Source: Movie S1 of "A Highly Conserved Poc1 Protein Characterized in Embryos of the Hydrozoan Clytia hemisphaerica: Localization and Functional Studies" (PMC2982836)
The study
The authors examine where the protein Poc1, known in other species as a component of centrioles and basal bodies, is found in embryos of the jellyfish Clytia hemisphaerica, and test its function by injecting eggs with a morpholino (Poc1-MO) designed to block translation of Poc1 mRNA. The morpholino affects only protein made after injection, not protein already stored in the egg.

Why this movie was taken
It is part of the functional tests. Three live embryos filmed in parallel are shown side by side: left, uninjected (labelled Control); center and right, two embryos from eggs injected with 2 mM Poc1-MO before fertilization (both labelled Poc1-MO). Imaging is transmitted light (DIC according to the caption), with no fluorescent marker or stain. The sequence starts at the 8-cell stage and covers about 3 h, with one image every 4 min. No clock or scale bar is visible in the first and last frames.

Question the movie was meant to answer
How do early embryos develop when new Poc1 synthesis is blocked, compared with an uninjected embryo filmed at the same time?

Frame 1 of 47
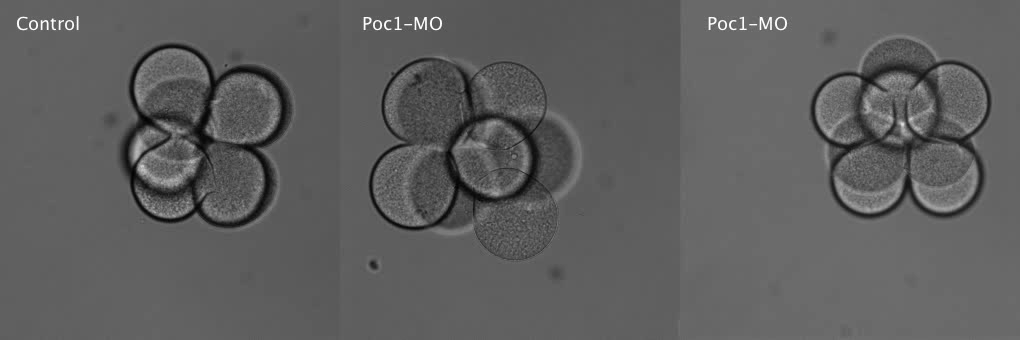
These are three jellyfish embryos in early cleavage, when the egg's cytoplasm is partitioned into smaller cells without growth, running largely on maternal stores of RNA and protein. In animal embryos generally, each round requires centrosomes to duplicate and separate, so that a bipolar spindle segregates the chromosomes and signals where the cortex should furrow. In hydrozoans the furrow typically cuts in from one side. Poc1 is a centriole component in other species, so the morpholino tests whether these rapid cycles need newly made Poc1. Protein stored in the egg is untouched, so any defect might emerge only as that store is diluted or used up over successive duplications.

At the 8-cell stage, control and Poc1-MO embryos look alike: blastomeres are round, finely granular, of broadly similar size, and joined at limited contacts, consistent with adhesion still being weak relative to cortical tension. Not every cell can be counted, because blastomeres overlap at different depths; the differing outlines reflect focus and orientation rather than treatment. No cell shows an unmistakable furrow. Both injected embryos have therefore completed the earlier cleavages, so stored Poc1 probably sufficed, or those divisions need little of it. Centrioles and spindles are unlabelled, so division timing and geometry will be the readout.

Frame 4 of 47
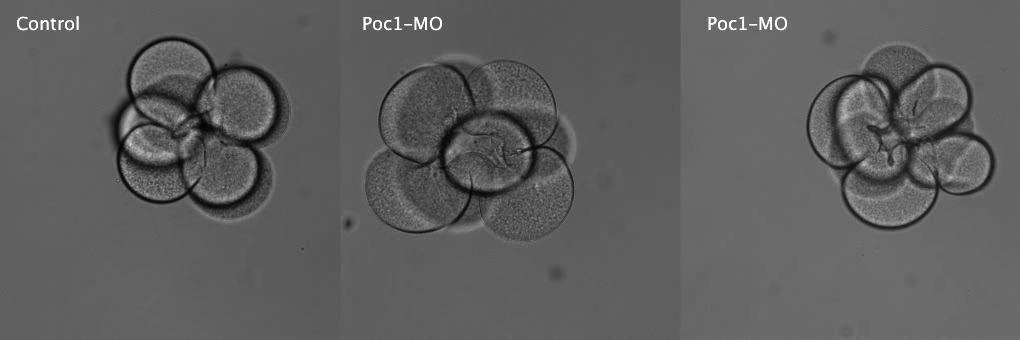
The blastomeres spend about 8 minutes rounded, with little change, then begin a cleavage round together, as expected when a shared maternal cell-cycle programme runs in near synchrony. Within the last 4 minutes, cells in the right Poc1-MO embryo elongate and shift against one another, and pleated clefts open on faces turned toward the embryo's centre, while their outer surfaces stay smooth. This fits hydrozoan one-sided furrowing, in which actomyosin probably gathers the cortex into folds at the advancing cut. The central Poc1-MO embryo shows similar pleats across its uppermost cell, with neighbours broadening. In the control, short dark folds appear where the cells meet, but overlap makes its furrows harder to confirm.

Neither injected embryo lags visibly, so the signals that start this furrowing apparently do not yet need newly made Poc1. Stored protein could be sufficient. The right embryo's deeper clefts may reflect viewing angle or a few minutes' head start. No cut is clearly complete, so whether these divisions succeed is still open.

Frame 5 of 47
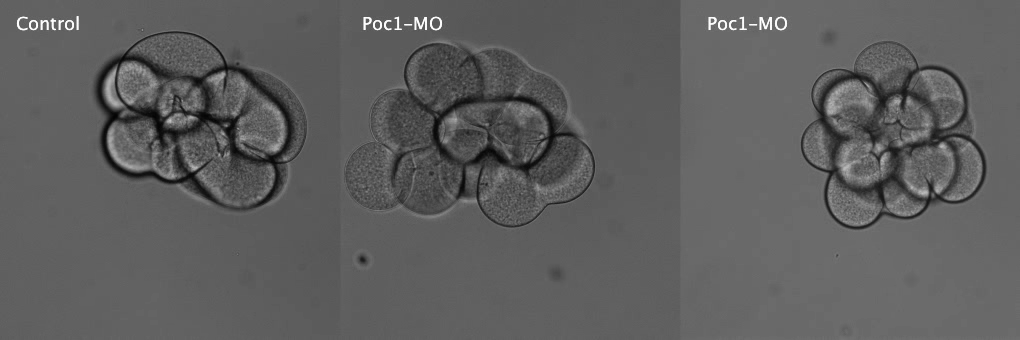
The 8-to-16-cell cleavage is now well under way in all three embryos, and most of the partitioning falls within these 4 minutes. In the central Poc1-MO embryo, the uppermost cell has stretched into two lobes, with a deep notch on one side and an unbroken margin opposite. This strengthens the case for one-sided furrowing: the cut has crossed part of the cell, and the remaining bridge still holds the daughters together. Its neighbours have become paired, rounded lobes. The right embryo looks furthest along, a cluster of smaller round cells, supporting a slight head start.

The control's furrows are now clear, with folded clefts near its centre, but several of its cells are only elongated, probably as their anaphase spindles lengthen. The injected embryos are therefore not behind. Two similar-sized lobes per cell imply working bipolar spindles, probably built on centrosomes assembled with stored Poc1. Final separation cannot be judged yet.

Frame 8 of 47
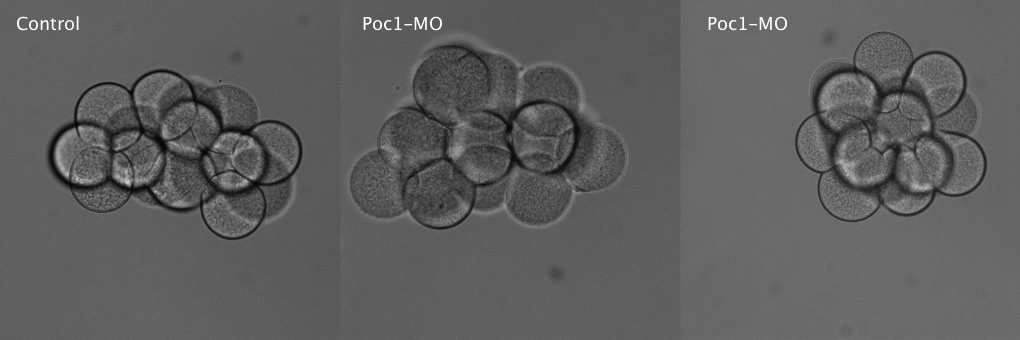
The control finishes most of its visible cuts within the first 4 minutes, and the 8-to-16-cell round then gives way to a pause. Its long, stretched outer cell becomes two round lobes with a narrowing notch between them, and these daughters then settle against each other at a small contact. In the central Poc1-MO embryo, the bridged cell also resolves into two rounded blastomeres that stay apart, so this furrow very probably went to completion. That answers, for this cell at least, whether division can succeed without new Poc1 synthesis.

The right embryo changes little, fitting its earlier start, although clefts facing its centre persist and could be either unfinished furrows or overlapping daughters. One outer cell of the central embryo stays about 12% wider than its neighbours, but it is about 10% narrower than the 8-cell blastomeres, so unequal division fits better than a missed one. Over the last 4 minutes all three embryos are nearly still, probably in interphase, when centrosomes and DNA are duplicated for the next round.

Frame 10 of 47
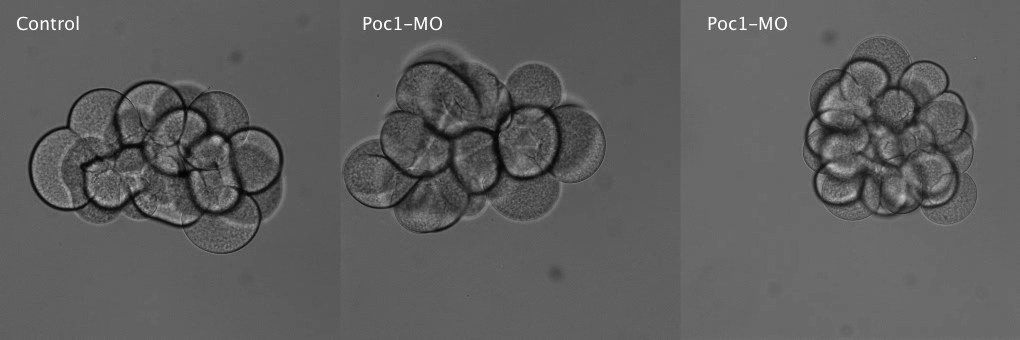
All three embryos enter the next cleavage, from 16 toward 32 cells. The right Poc1-MO embryo leads again: one of its inner cells is becoming two-lobed after 4 minutes, and by 8 minutes the cluster has broken into many smaller, rounded cells. The control and central embryos stay quiet for the first 4 minutes, then their blastomeres stretch, with jagged or pleated folds at inward faces while outer margins stay smooth, again fitting one-sided furrowing.

Furrowing recurs about 24 minutes after the previous round in each embryo, so the injected embryos keep pace with the control. Centrosomes have therefore probably duplicated again, using stored Poc1 or needing little of it. The central embryo's large cell also elongates and folds, so whatever made it large, it has not left the cycle. The clefts noted earlier in the right embryo did not advance during the pause, so overlapping daughters explain them better than furrows already cutting.

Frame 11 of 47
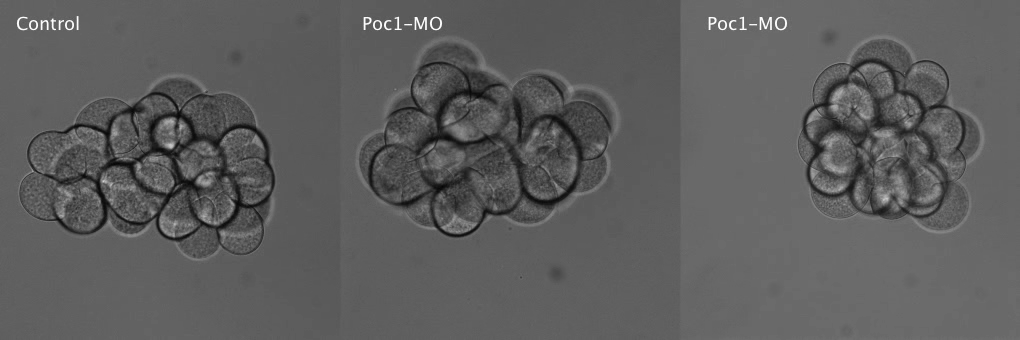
The control and central Poc1-MO embryo make most of their visible 16-to-32-cell cuts within these 4 minutes, so the cortex converts the folds of the last frame into separate cells quickly. In the control, the large outer blastomere has given way to smaller round lobes, and most margins are now scalloped with new cells, though one broad pair is still joined. In the central embryo, the large cell appears to have split into a round outer cell and an inner neighbour, so its size did not prevent it from dividing. A neighbouring cell has lengthened, with a fine cleft running inward from one end while much of its outline stays smooth, so its furrow is probably still advancing.

The right embryo is still rearranging strongly, with creased inner cells that are probably finishing their cuts. One outer cell at its margin remains a single round body, about the size of a 16-cell-stage blastomere, while its neighbours have become smaller, so it is late or has missed this round. Most cells in both injected embryos nevertheless divide with the control.

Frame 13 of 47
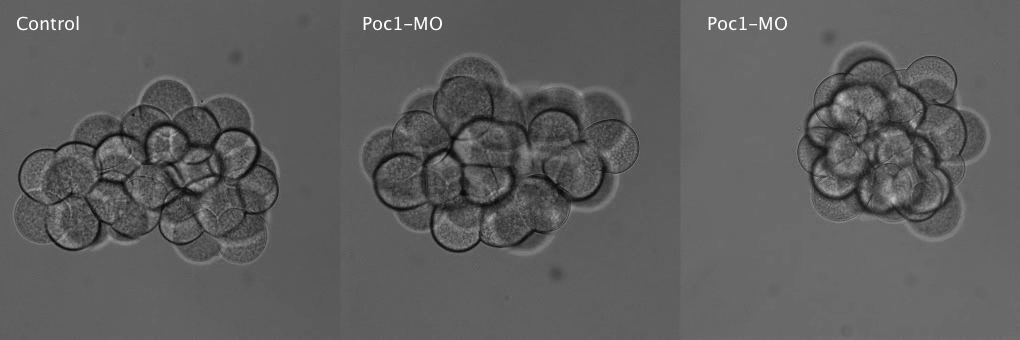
The control and central Poc1-MO embryo finish most of their visible 16-to-32-cell cuts in the first 4 minutes, then pass into the quiet part of the cycle. In the central embryo, the broad oval outer cell, still crossed by pleated clefts at the last note, becomes two rounded lobes, and the lengthened neighbour is replaced by smaller rounded cells. These daughters stay distinct over the next 4 minutes, so their furrows very probably completed, and spindle and cortex still cooperate despite blocked Poc1 synthesis.

Neighbouring cells then settle together, and some inner borders in the central embryo straighten. Cortical tension probably relaxes after cytokinesis, letting adhesion widen the contacts, although a tilted view could contribute. The control likewise settles into rounded cells of broadly similar size.

The right embryo's inner cells shift and overlap differently, with creases but no clear new separation, which could be repacking. Its large outer cell is still whole, partly hidden behind a neighbour, now that the rest of the round is over, so this cell has probably fallen one division behind.

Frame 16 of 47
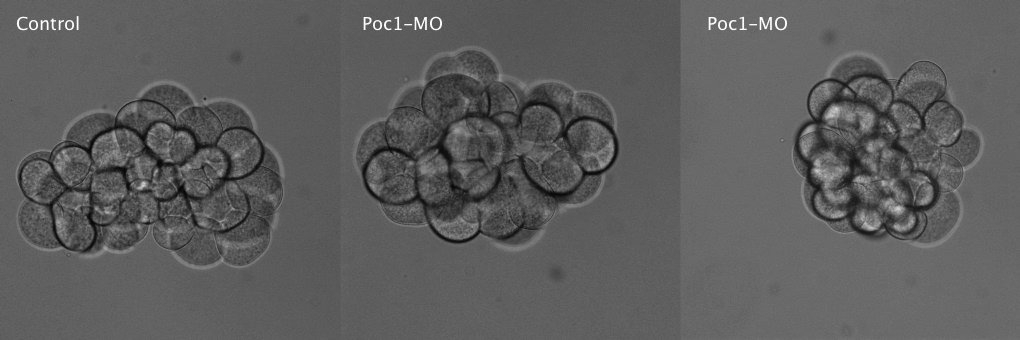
All three embryos rest for about 8 minutes, then start the next round, from about 32 toward 64 cells, within the last 4. In the control, broad cells at one end and across the middle give way to smaller round or two-lobed ones, while several outer cells remain whole. In the right Poc1-MO embryo, inner cells begin to look lumpy slightly earlier, then break into many small lobes, and a large outer cell becomes smaller ones. The creases noted before in this embryo led to no clear separations for 8 minutes, so they were probably mostly repacking.

The central embryo shows fewer cuts: one outer cell looks two-lobed, but several broad cells, one near its centre, only round up or shift. Rounding probably reflects mitotic cortical stiffening before furrowing. This could be an early sign of slower cycling as stored Poc1 thins out, but a few minutes' asynchrony or hidden furrows would look the same. The right embryo, still on schedule, argues against a general delay.

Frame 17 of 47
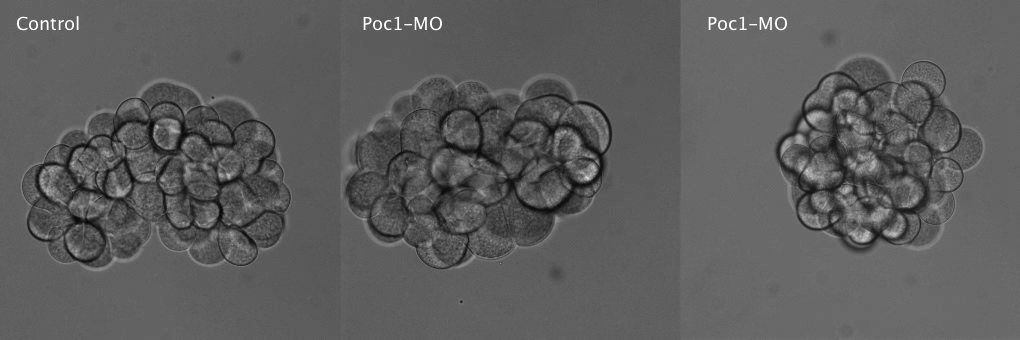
The central Poc1-MO embryo now joins the 32-to-64-cell round in earnest, so its few cuts at the last note were probably asynchrony of a few minutes rather than failing division. Its broad central cell has been replaced by a stretched, folded profile with two lobes, and a rounded outer cell at one end by smaller lobes. Beside these, a broad cell is notched by pleats on its inner face while its outer margin stays smooth, again one-sided furrowing caught partway. Several cells remain broad, so the round is unfinished here.

The control is further along: its remaining large outer cells have mostly given way to small round ones. The right embryo adds small lobes in its crowded part, though some outer cells on the opposite side stay large, perhaps because they divide later. A slight lag in the central embryo remains possible, but it differs from the right embryo despite the same morpholino, so stored Poc1 probably still supports spindle assembly in both.

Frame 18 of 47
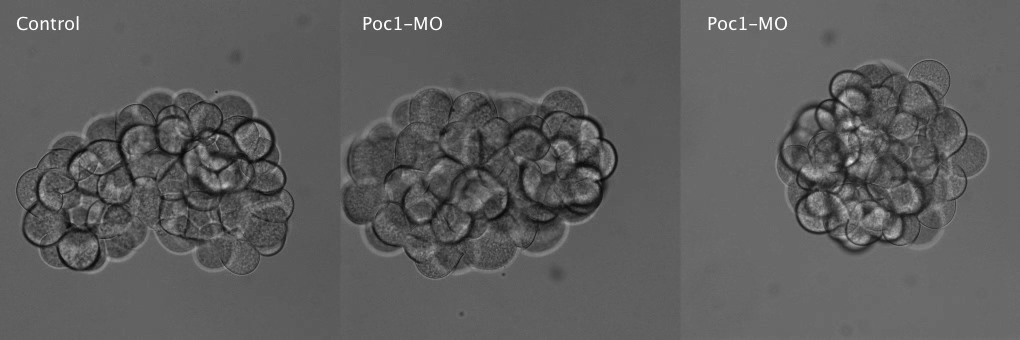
The central Poc1-MO embryo pushes the 32-to-64-cell round forward, as cells that were rounding or only notched become smaller lobes. At one end, its broad outer cells give way to a scalloped group of smaller blastomeres. The notched inner cell now shows separate lobes along a still-smooth outer margin, as expected if its one-sided furrow has advanced but the last bridge may remain. Another cell has a fresh crease, so division here is staggered rather than stalled. The folded central cell now looks rounder and still creased; overlapping daughters or an unfinished cut would both fit.

The control is also still dividing: a broad outer cell on its upper side is replaced by two smaller domes, and cells in one crowded region remain folded. The central embryo is therefore not clearly behind it. In the right embryo, the outer cell that had missed the previous round breaks into smaller bodies, probably dividing one generation late, so its delay was not a permanent arrest. Stored Poc1 probably still suffices for most cells, or this round needs little of it.

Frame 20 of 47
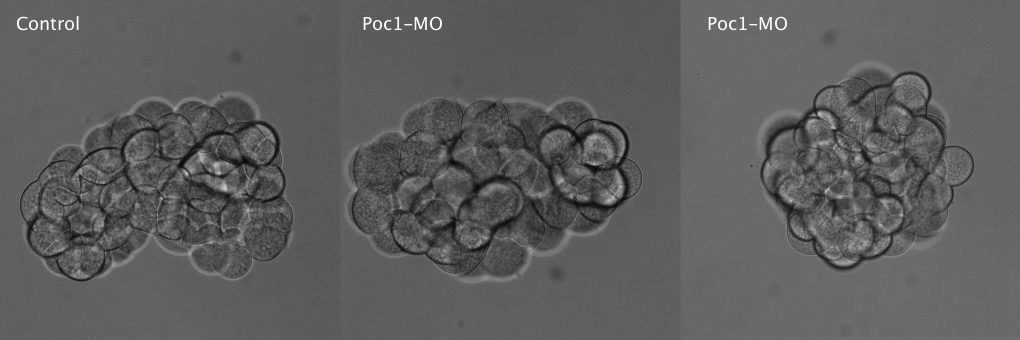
The embryos move from the 32-to-64-cell cuts into the quiet part of the cycle, when tension left from cytokinesis probably relaxes and adhesion draws neighbouring cells together. The control barely changes over these 8 minutes: its cells stay distinct and settle along slightly broader contacts, with angular gaps between some of them.

The right Poc1-MO embryo changes most, as its cluster spreads and turns. Many dark inner clefts soften, but small cells remain with borders between them, so this looks like repacking and widening contacts rather than lost divisions. In the central embryo, the crowded end resolves into a tighter group of rounded cells. Its folded inner cell loses its creases within 4 minutes and becomes a smooth oval. One daughter may now lie over another, or the furrow may have regressed, as could happen if spindle signalling failed. One ambiguous cell cannot separate these, so stored Poc1 still seems sufficient for most visible divisions.

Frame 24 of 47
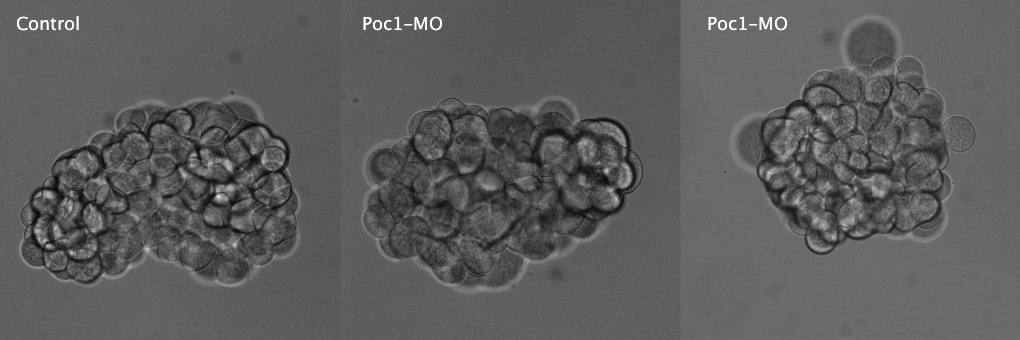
The embryos run another synchronous cleavage round, from about 64 toward 128 cells, roughly 28 minutes after the last. The right Poc1-MO embryo leads: lobes appear in its interior by 8 minutes and fill much of the cluster by 12. The control follows from one end, then across the embryo, until most of its visible cells are small, with a few broader cells left on its upper side. The central embryo cuts mostly in the last 8 minutes, with its crowded end lobing late and several broad cells remaining. The shared clock therefore still runs without new Poc1.

Success is less uniform in some outer cells. In the right embryo, two large, round blastomeres at the margin stay smooth while neighbours shrink, and they become more exposed as the cluster shifts. They are about as wide as 32-cell-stage blastomeres, so they are probably at least one division behind. A smaller, barely attached cell also stays whole. Stored Poc1 running short in some cells could explain this, but so could injection damage or weak adhesion, and most cells do not share the delay.

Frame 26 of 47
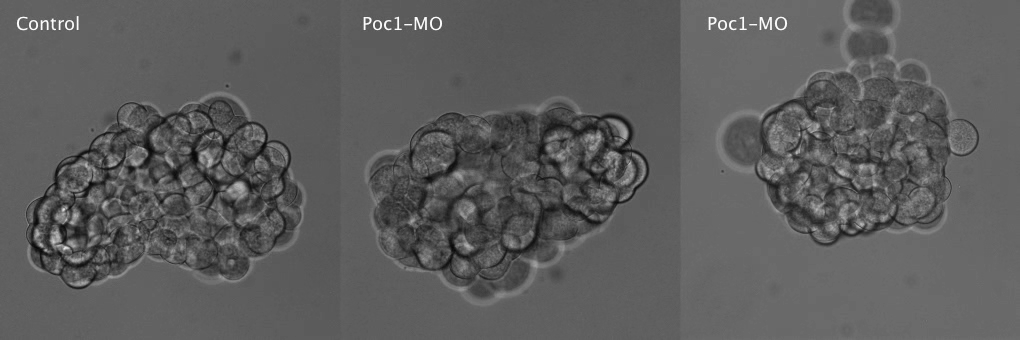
All three embryos finish the 64-to-128-cell round with some late cuts. The control's remaining broad cells on its upper side break up in the first 4 minutes, and its small, fairly even blastomeres keep shifting against one another. In the right Poc1-MO embryo, one of the two large marginal cells is replaced within 4 minutes by two smaller bodies in a row, which stay distinct. This is very probably a division, so the cell was not arrested. The daughters are still about 64-cell-stage size, however, while their neighbours are entering the 128-cell stage, so this lineage remains a generation behind. The other large cell and the barely attached one remain whole.

In the central embryo, the broad cell near the middle first bulges and folds, then gives way to several overlapping lobes. A large outer cell beside it only rounds up, without a clear furrow. Most visible cells can thus still divide using stored Poc1, but cell size and timing look more uneven than in the control. Centrosome duplication could be slowing in some cells, though large cells that inherited more cytoplasm, or injection damage, could give the same picture.

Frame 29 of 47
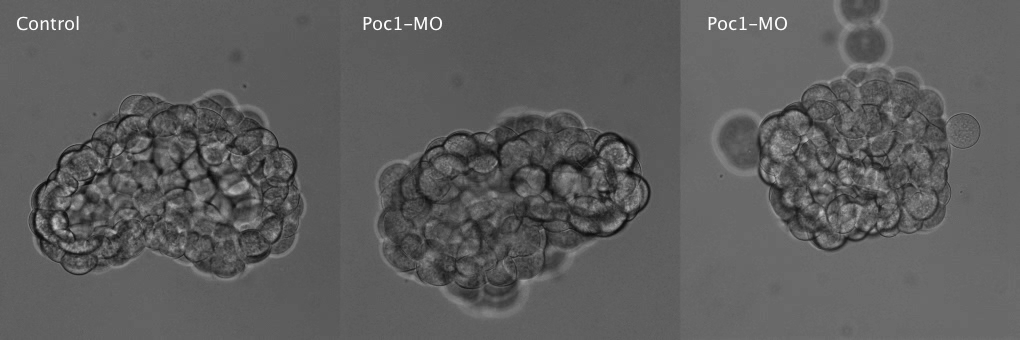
The right Poc1-MO embryo rests between cleavage rounds, and the control joins it after about 4 minutes, as adhesion probably pulls their cells into a more continuous layer. Control cells broaden their contacts, scallops along the margin become shallower, and inner borders look more angular. At one end its cells begin to outline a ring around the interior. In Clytia a blastocoel already lies inside a single layer of blastomeres by this stage, and apical-basal polarity becomes visible from about 128 cells (PMC12221298). One out-of-focus outer cell of the control becomes two domes only after 8 minutes, so late division is not unique to the injected embryos.

The right embryo also tightens, so this packing does not visibly need newly made Poc1. Its large marginal cell and barely attached cell stay whole, while the two bodies that separated earlier remain distinct. The central embryo stays more active, especially in the last 4 minutes. Its large outer cell keeps its breadth for about 8 minutes, then smaller rounded cells, including a touching pair, occupy that region. It has probably divided late, although the embryo also rolls.

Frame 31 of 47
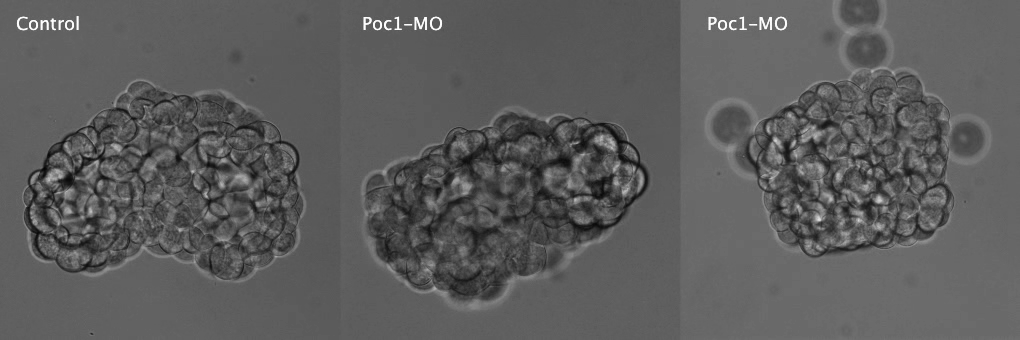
The right Poc1-MO embryo leads the next round, from about 128 toward 256 cells, roughly half an hour after its last one. Clefts deepen in its interior within 4 minutes, and by 8 minutes much of the cluster is small, rounded lobes. Its remaining large marginal cell, slightly elongated at first, splits within 4 minutes into two equal round bodies. These are only about 64-cell-stage size, so this cell can still divide but is about two generations behind its neighbours. The barely attached cell stays whole and shifts out of focus at the embryo's edge. These outer cells hardly adhere to the embryo, so weak adhesion and delayed cycling go together here; which comes first cannot be told.

The central embryo loses many of its smooth, broad contacts in the last 4 minutes as cells bulge and crease, probably rounding for mitosis and starting to furrow; its rolling adds to the change. A broad cell at the lower margin remains. The control is only beginning, with rounder, paired lobes at one end and along the upper margin.

Most cells in both injected embryos thus keep dividing without an overall delay, probably on stored Poc1.

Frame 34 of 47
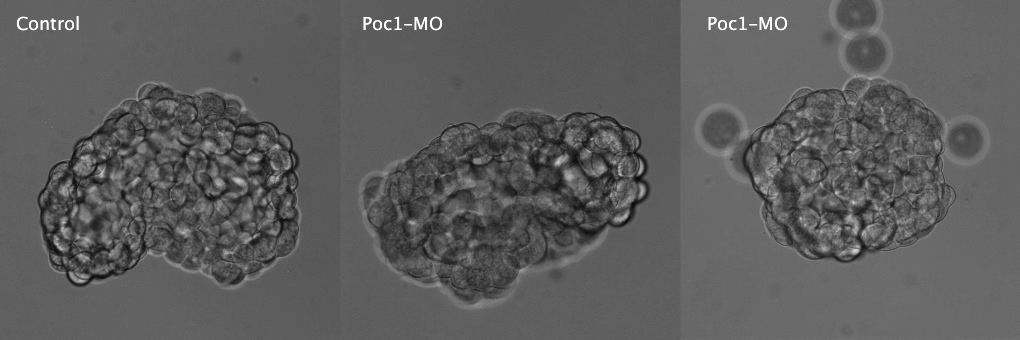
The control now takes its turn in the 128-to-256-cell round: rounding and pairing spread from one end in the first 4 minutes, and by 8 minutes most visible cells are small and fairly even. Its two arms also draw closer around the notch between them, probably because adhesion and cortical tension pull the sheet toward a compact blastula.

The right Poc1-MO embryo, which divided first, settles instead. Its clefts soften, cell borders fit together and its angular outline becomes rounder, so compaction also proceeds without new Poc1. The round cells at its edge take no part: they stay undivided and unflattened outside the outline.

The central embryo divides less evenly. Its crowded end produces small, distinct lobes, mainly in the first 8 minutes, whereas broader cells persist elsewhere. The broad cell at its lower margin shows a fine inward cleft for 8 minutes, then lengthens and bends without clearly separating. A slow furrow or an overlapping neighbour would both fit. In each injected embryo the lag concerns a few cells rather than the whole, which Poc1 shortage, injection damage or unequal inheritance could all produce.

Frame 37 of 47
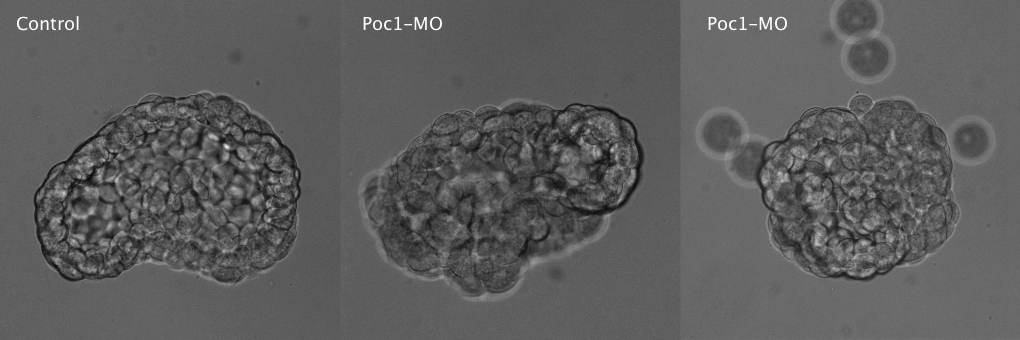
The control is turning from a cluster of blastomeres into a blastula. Over these 12 minutes its cells press into a continuous, one-cell-thick outer layer around the blastocoel, the scalloped margin smooths, and the deep notch opens into a shallow concavity. Adhesion spreading along cell contacts, together with cortical tension, probably drives both the smoothing and the rounding.

The central Poc1-MO embryo does the same at its crowded end, whose bumpy lobes become a smooth, rounded cap within about 8 minutes. Elsewhere its cells remain broader and looser. The slow cell at its lower margin is replaced by small lobes in the first 4 minutes, so it probably divided late. Beside it, several cells form a bulge.

The right embryo mostly rests, and only in the last 4 minutes do a few clefts and smaller lobes hint at its 256-to-512-cell round. It also pulls away from its outer cells: two above become separated by a gap, two lie at one side, and the barely attached one lies at the other. All stay whole, so the compacting layer has probably excluded cells that fail to adhere. A further small round cell is exposed at the upper notch.

